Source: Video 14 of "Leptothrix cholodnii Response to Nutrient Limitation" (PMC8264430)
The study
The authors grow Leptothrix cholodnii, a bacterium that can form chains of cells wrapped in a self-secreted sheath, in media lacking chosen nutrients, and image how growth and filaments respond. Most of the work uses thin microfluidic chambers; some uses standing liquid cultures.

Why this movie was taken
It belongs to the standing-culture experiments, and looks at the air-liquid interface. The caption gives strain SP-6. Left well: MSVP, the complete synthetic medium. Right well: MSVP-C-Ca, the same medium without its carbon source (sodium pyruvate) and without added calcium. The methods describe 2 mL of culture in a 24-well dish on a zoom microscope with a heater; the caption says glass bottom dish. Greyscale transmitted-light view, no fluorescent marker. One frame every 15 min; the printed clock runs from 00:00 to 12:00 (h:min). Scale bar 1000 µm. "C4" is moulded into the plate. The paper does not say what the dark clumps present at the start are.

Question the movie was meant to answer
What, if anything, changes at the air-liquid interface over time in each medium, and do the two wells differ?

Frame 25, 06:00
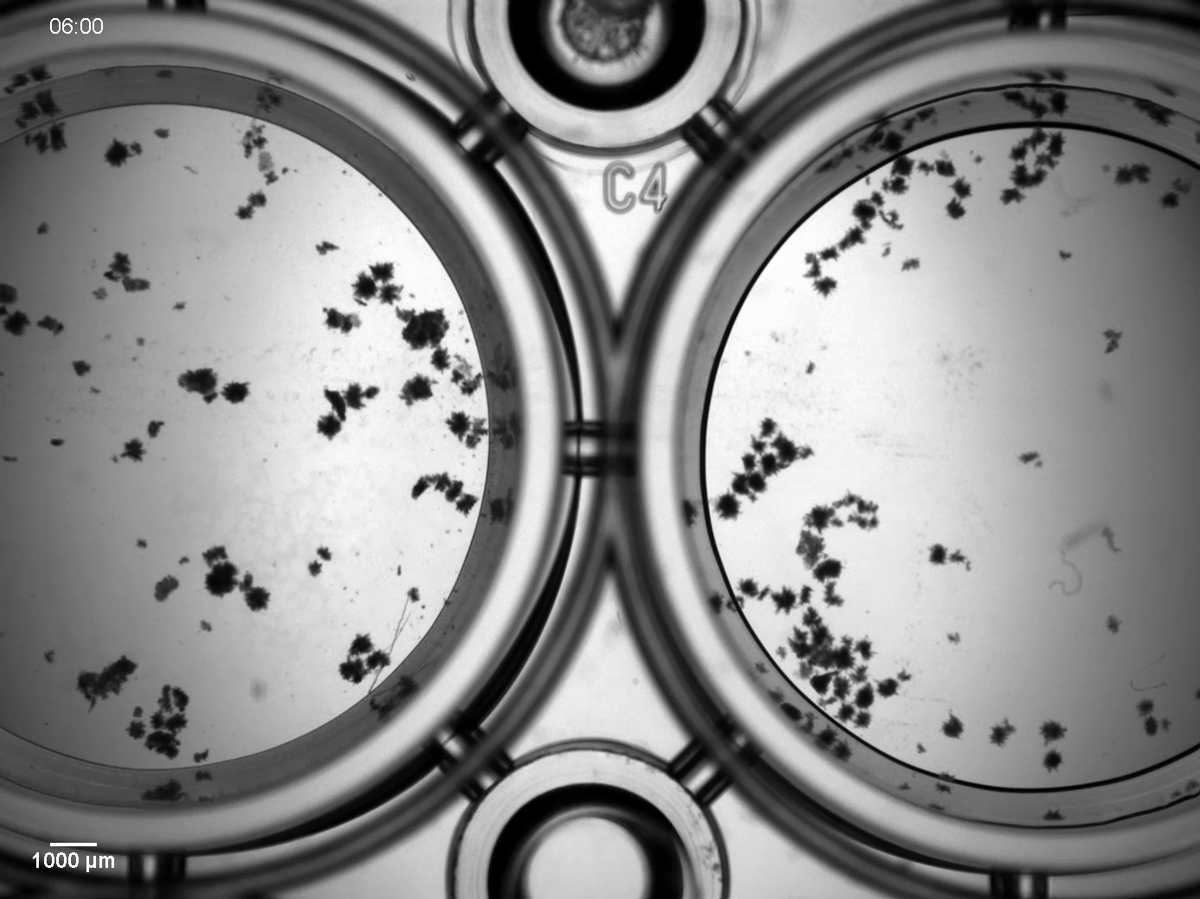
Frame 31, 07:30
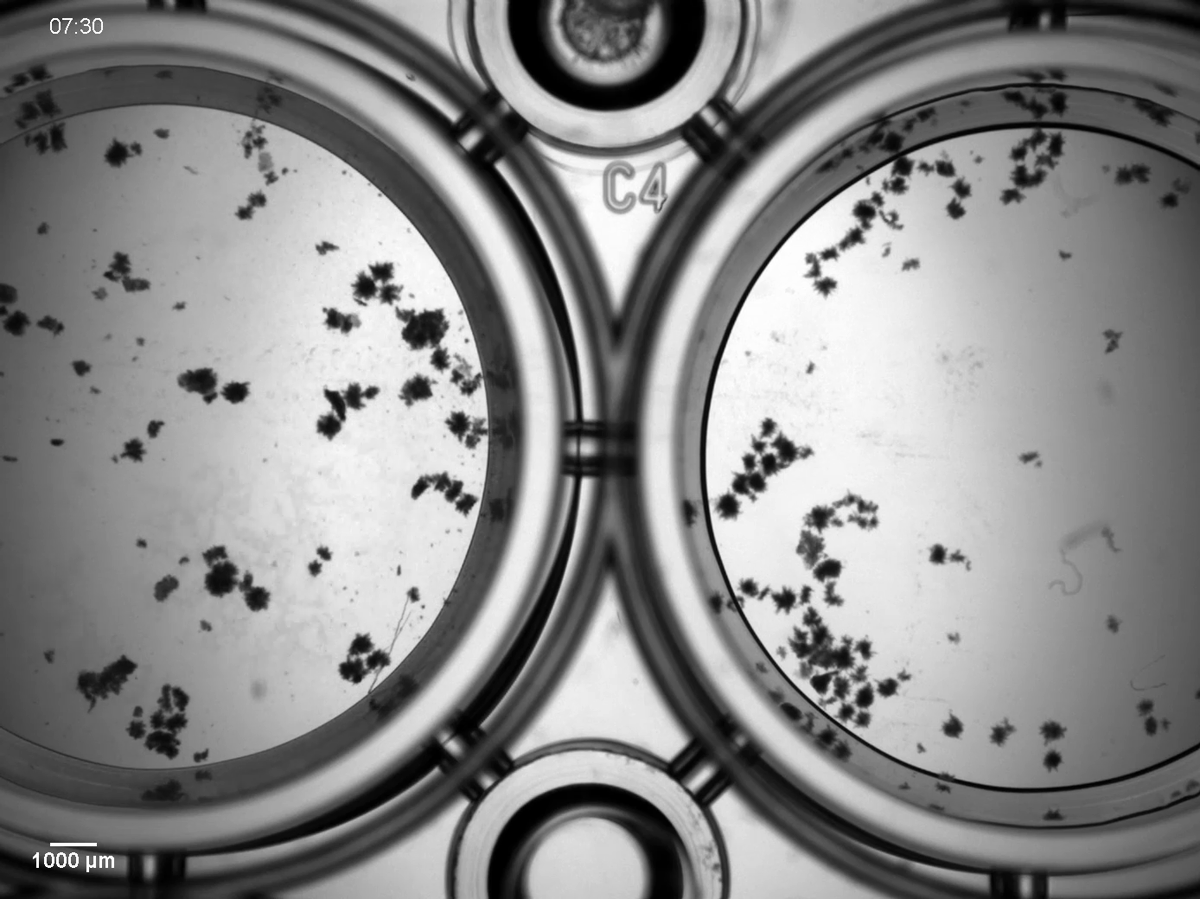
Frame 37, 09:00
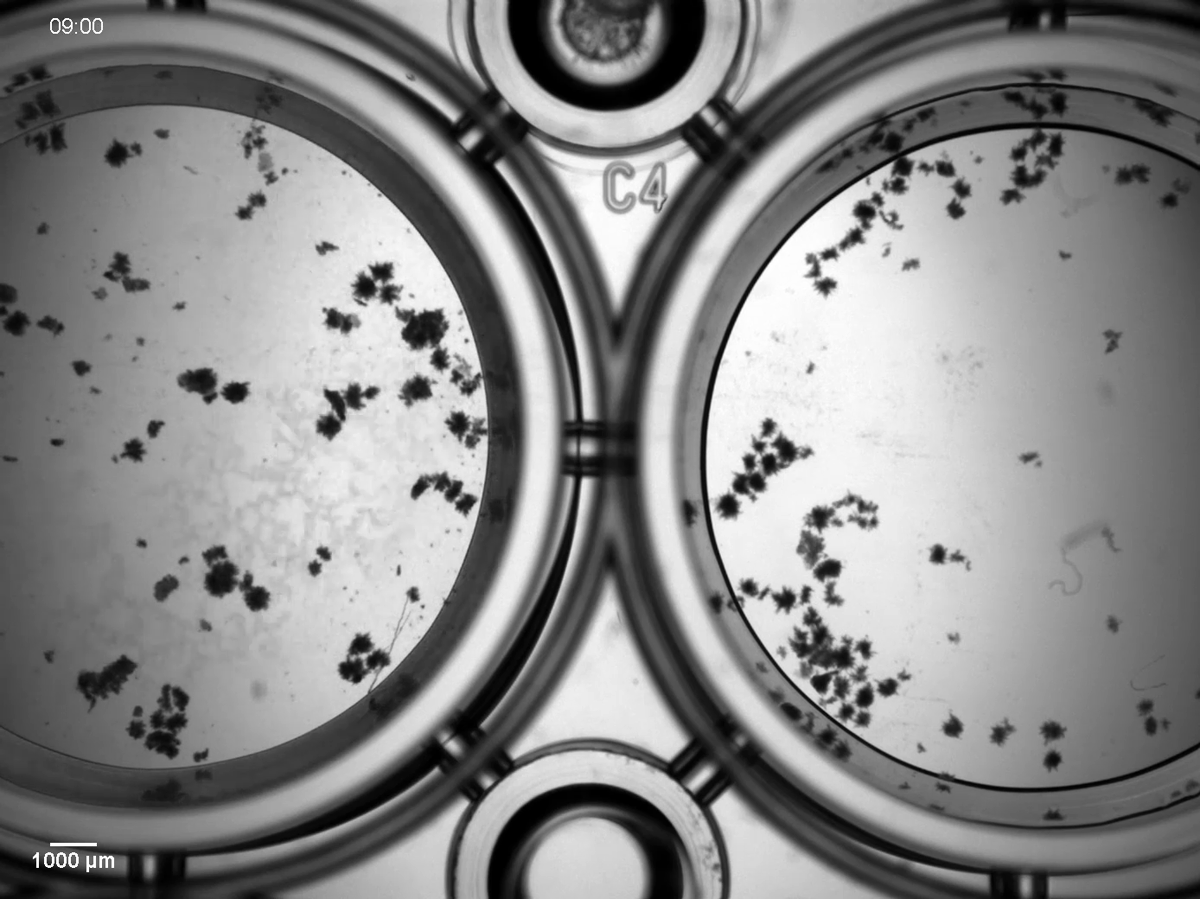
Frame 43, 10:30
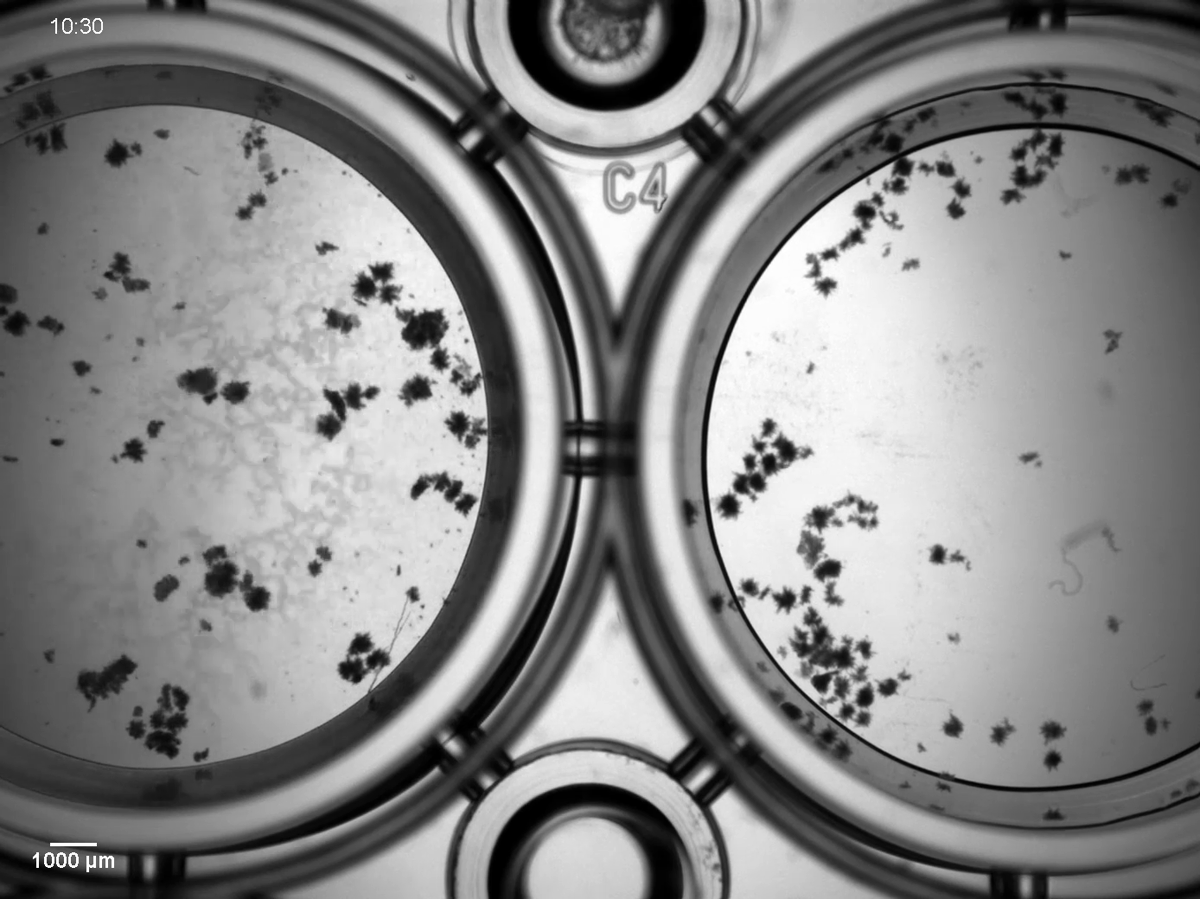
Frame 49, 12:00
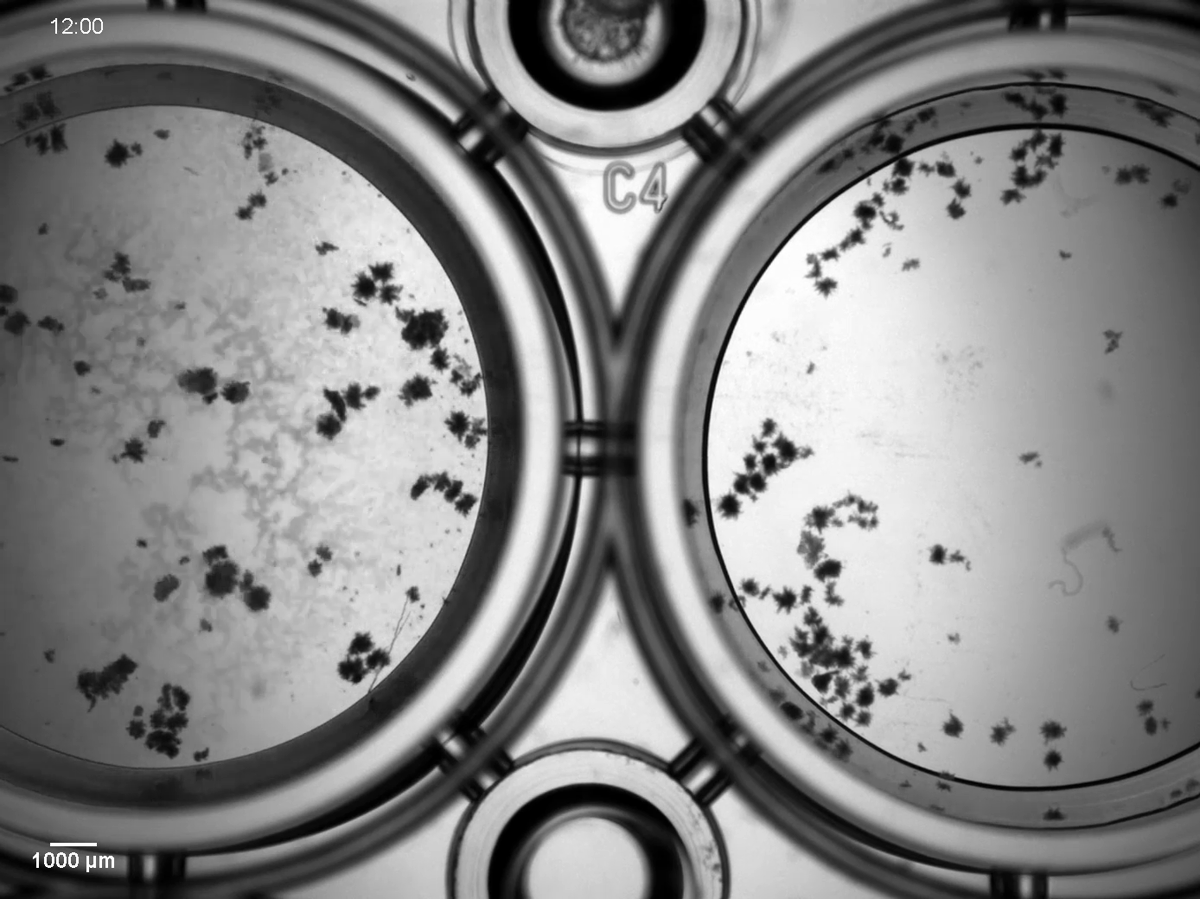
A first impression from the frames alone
Fed population forms a branching web with a nearly fixed strand width instead of a uniform film. The frames show faint mottling joining into branching strands around clear gaps, with branches and loops by about 09:00. The notes measured strands about 0.14 mm wide that darken to 12:00 without becoming much wider, and gaps a few hundred micrometres across. A pellicle built only by local growth should fill its gaps or coarsen. A held width suggests that a physical rule sets the scale. Inference: sticky sheathed chains may collide and arrest as a percolating surface gel, capillary attraction may gather filaments on the surface, or oxygen-guided swimming may drive plumes. Arrested aggregation fits best, because the pattern keeps its arrangement while it is carried. The deprived well never shows this texture.

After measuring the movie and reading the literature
Floating bacterial web darkens without its strands widening
In the one well-fed dish filmed, filament-forming bacteria built a drifting, branched web at the water surface, and over the last hours its strands grew darker while keeping nearly the same width, whereas the one starved well showed no such web.

First, what could not be tested. There is one fed well and one starved well, with no mutants, depth series, cell-free well or density calibration. The cause of the pattern is therefore inferred, and the claim is about this well.

Seen: the fed culture of Leptothrix cholodnii builds a branched floating web (1 of 1 fed wells, 0 of 1 starved), and its strands darken with little widening. Background division shows patches near 05:00 and branches by 06:00, earlier than the first reader saw.

Width needed care, because faint patterns read as too narrow. The final pattern, faded to early strength, also read narrower, so most early widening is bias, leaving perhaps 10-20% real. From 08:45 to 12:00 half-length stayed at 135-147 µm while pattern amplitude doubled. Planted lines of other widths were told apart, so this is not an optical floor; true width is about 0.15-0.17 mm.

The strongest evidence is one patch (1 of 1 tracked) followed through about 60 degrees of turning in the last 1.5 h. Its layout stayed correlated at 0.91 or better, area changed by under 3%, and dark fraction held. Strand-gap density difference rose 1.7-fold, so lateral squeezing does not explain the late darkening. Tracking failed before frame 43.

Against a strict reading: widths still crept up 6-7% after 08:45, the web's dark fraction rose from 0.27 to 0.31, and patch gaps greyed.

The starved well shows no web; the same pattern planted at one tenth strength would have been detected.

Inferred: sticky chains lock into a raft, fixing layout, and growth and capture then thicken strands. Scooped film is tangled filaments, and a second strain's still image shows a clearer tree-like web. Amplitude doubles in about 2.5 h, near the printed 2.37 h for filament length, but the tracked patch takes about 2 h, so the match is loose. Growth and arrest are not alternatives. A rule setting the scale is weak: no repeatable spacing. Late plumes fit poorly, since the layout is carried and not renewed; early plumes and capillary attraction remain possible.

The nearest paper is the source itself: Figure 5B and text report the film, its filaments and its absence in starved medium, but not width, drift or darkening. Re-aggregation of Leptothrix fragments is known. A later porous-pellicle paper is recalled but was not found. What is left is a modest addition.

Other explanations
1. Bioconvection plumes draw the pattern (about 0.1). For: B. subtilis plumes are sub-millimetre thick (PMC6499031), and vortex-like surface motion is seen. Against: plumes should refresh, whereas this layout keeps correlation 0.9 for 1.5 h. That test covers only frames 43-49; earlier plumes are not excluded. Plumes may also deliver cells or drive the drift.

2. Capillary attraction gathers rafts (about 0.3 as a contributor, overlapping the best explanation). Not separable from stickiness here.

3. Flow compresses a thin film into strands (0.05). Against, for the last 1.5 h: the patch changes area by under 3% while its strand-gap difference rises 1.7-fold. Not tested earlier.

4. Optical or condensation artefact (0.03). Against: the pattern moves while clumps and plate hold within 0.7 px, and the neighbouring well stays clear.

5. Fixed width is an imaging floor (0.05). Against: planted lines from 64 to 255 µm are told apart.

6. A pattern-selecting rule sets the spacing (0.1). Against: no repeatable spacing peak.

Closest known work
Nearest: PMC8264430 (source, opened). Same web and same medium difference, as stills and one line of text. Left as new: strands that darken with nearly held width and layout while carried, in one well.

PMC5037351 (opened, passages): OUMS1 sheath fragments aggregate and elongate again into large clumps. Same proposed mechanism; no surface web in the passages read.

PMC5884953 (opened, passages): B. subtilis matrix-bound macro-clusters with vortex-like movement before a pellicle; cluster formation did not need flagella; no fixed-width branched web in the passages read.

PMC6499031 (opened, passages): B. subtilis plumes and streaks under a pellicle; supplies the plume rival.

PMC4216135 (opened, passages): A. baumannii surface clusters enlarge into a pellicle without anchoring.

PMC4036044 (opened, passages): motility affects P. aeruginosa pellicle form.

PMC4206854 (abstract only): reticulate patterns of gliding cyanobacterial filaments; a different route to a web.

Lead from memory, not tested: a later paper on porous pellicle formation by Leptothrix. A search by that title did not return it. If it is as I recall, it reduces novelty further.

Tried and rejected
The first starved-well contrast measure rose with time, 0.4 to 14.7, which looked adverse; clump edges were not well masked and shifted by sub-pixel amounts. It was replaced with an edge-masked measure and planted controls. The raw rise in half-length (56 to 140 µm) suggested strong widening; the fading control showed most is low-contrast bias, not all. A spacing peak was sought and not found. Lateral compaction as the cause of late darkening was rejected. The backward track failed at frame 42 (correlation 0.4), where part of the patch lies behind a clump. Block matching gave median speeds near zero at frames 29 and 37 because fixed background was included, so those medians are not web speeds. A check returned no output and was rerun as a check.

